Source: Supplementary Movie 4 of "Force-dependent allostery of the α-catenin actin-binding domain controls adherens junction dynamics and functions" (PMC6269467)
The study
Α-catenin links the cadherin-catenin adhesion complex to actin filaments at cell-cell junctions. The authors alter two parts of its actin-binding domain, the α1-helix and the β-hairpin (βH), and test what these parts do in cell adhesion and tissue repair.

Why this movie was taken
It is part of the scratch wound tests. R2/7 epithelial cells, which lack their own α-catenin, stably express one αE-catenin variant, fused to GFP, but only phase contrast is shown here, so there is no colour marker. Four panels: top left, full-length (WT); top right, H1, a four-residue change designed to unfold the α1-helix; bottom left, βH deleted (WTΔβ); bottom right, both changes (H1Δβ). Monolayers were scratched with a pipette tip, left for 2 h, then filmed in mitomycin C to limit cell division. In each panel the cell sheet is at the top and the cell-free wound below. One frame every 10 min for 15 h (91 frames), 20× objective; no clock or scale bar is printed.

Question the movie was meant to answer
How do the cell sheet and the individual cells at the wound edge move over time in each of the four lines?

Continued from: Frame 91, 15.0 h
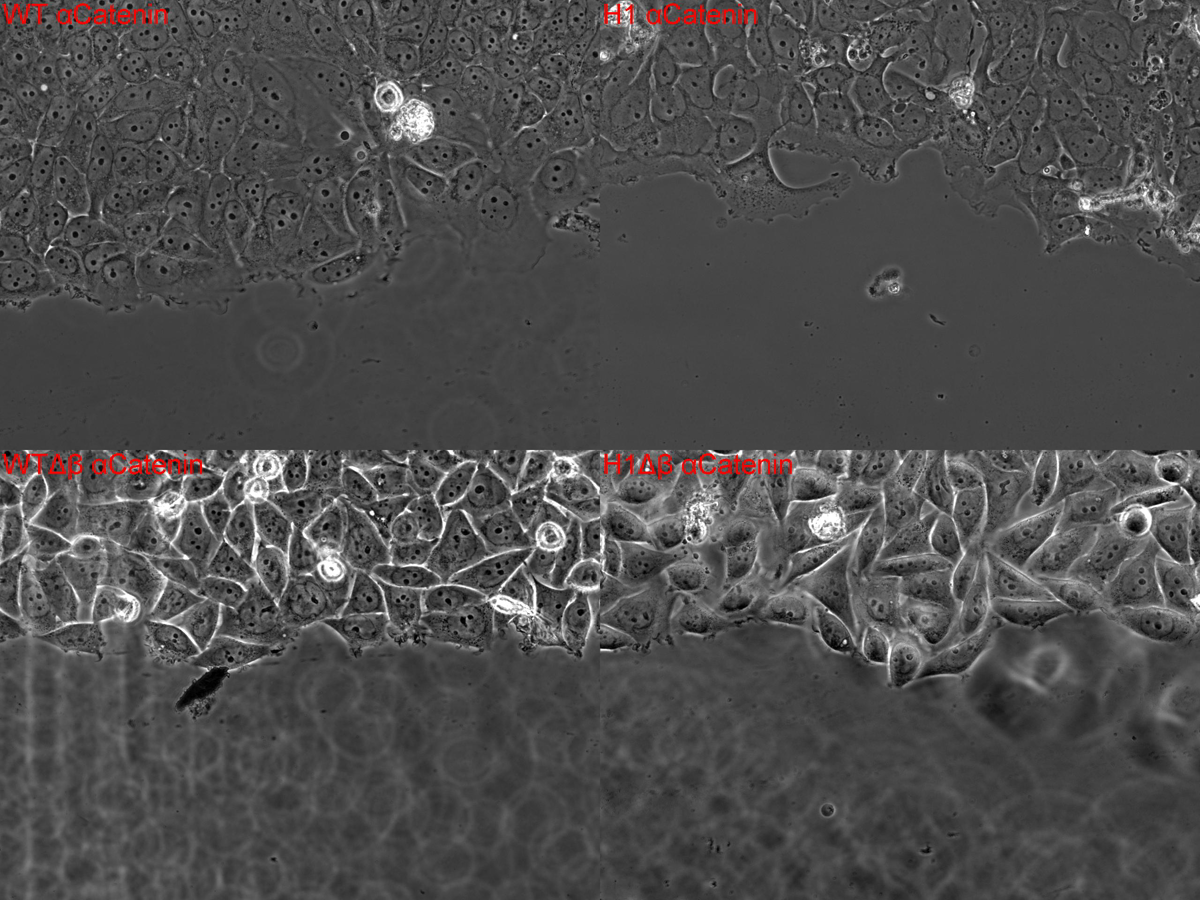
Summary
Cadherin–catenin complexes let epithelial cells pull on neighbours while edge cells crawl into a wound. Over 15 h all four sheets advanced but left their wounds open. WT cells moved as a flat, closely apposed sheet at a nearly steady pace, gaining roughly three cell diameters. H1 cells also stayed closely apposed, and over the first 3 h their front gained about as much as WT. From about 7 h it slowed, and after 8.2 h it gained only about a third as much as WT. From about 13.0 h one flank of its leading cell parted from the sheet, opening a bay to the wound.

WTΔβ and H1Δβ cells kept bright, separate outlines, rounded, divided, respread and protruded individually, yet their fronts kept moving throughout. Final gains were about 60% of WT for H1, 65% for WTΔβ and 70% for H1Δβ. βH loss therefore slowed advance relative to WT but did not stop it.

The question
The movie answers this partly. WT advances most. H1 and H1Δβ gain equally up to 8.2 h and WTΔβ less; after that H1 gains least and both βH-deleted lines about twice as much as H1. Near the edge, about three-quarters of WT movement over an hour is mainly toward the wound, about two-thirds in the βH-deleted lines, but only about a third in H1, where movement along the wound is at least as common. H1 therefore moves at a similar local speed with poorer direction, though fewer H1 regions could be followed reliably. WT and H1 edge cells spread thin lamellae with followers attached (8.2, 12.5 h). βH-deleted edge cells often lie along the margin and push out singly or in small groups, clearest in H1Δβ at 12.5–15.0 h, though none visibly leaves the sheet for good. One field per line, uneven starting edges and residual division prevent ranking the slower three, and junctional force was not measured.

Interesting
H1 cells keep moving but lose direction, and their front stalls while most contacts hold. In vitro, removing the first helix lets the cadherin–catenin complex bind actin stably under minimal load (PMC9402232). Persistent binding might make junctions too stable for cells to rearrange toward the wound. However, three H1 cells collapsed or turned granular near the stalling front (8.2, about 8.5 and 9.5 h), and local death could also disturb it. Confidence in the slowing is good for this field, in the cause low; cell tracking, a death dye and traction microscopy across many wounds would separate these.

Rounding looks more frequent in the βH-deleted lines, WTΔβ especially, despite mitomycin C. Most events followed closely were divisions, but daughters could respread very unevenly: in WTΔβ one took about two hours longer than its sister, and in H1Δβ a pair stayed round beyond the margin before flattening. Unstable adhesion could explain this, though WT also carried two round cells for more than ten hours, probably on top of the sheet. I am fairly sure of the mixture, less of the difference in frequency. Counting events with a chromatin reporter and a death dye would test it.

βH-deleted cells keep phase-bright borders throughout, even as their fronts advance. They may be thicker and less spread, with looser contacts, though density or optics could contribute. I am confident of the appearance, not the cause; confocal height measurements and junctional actin staining at matched density and GFP level would test it.

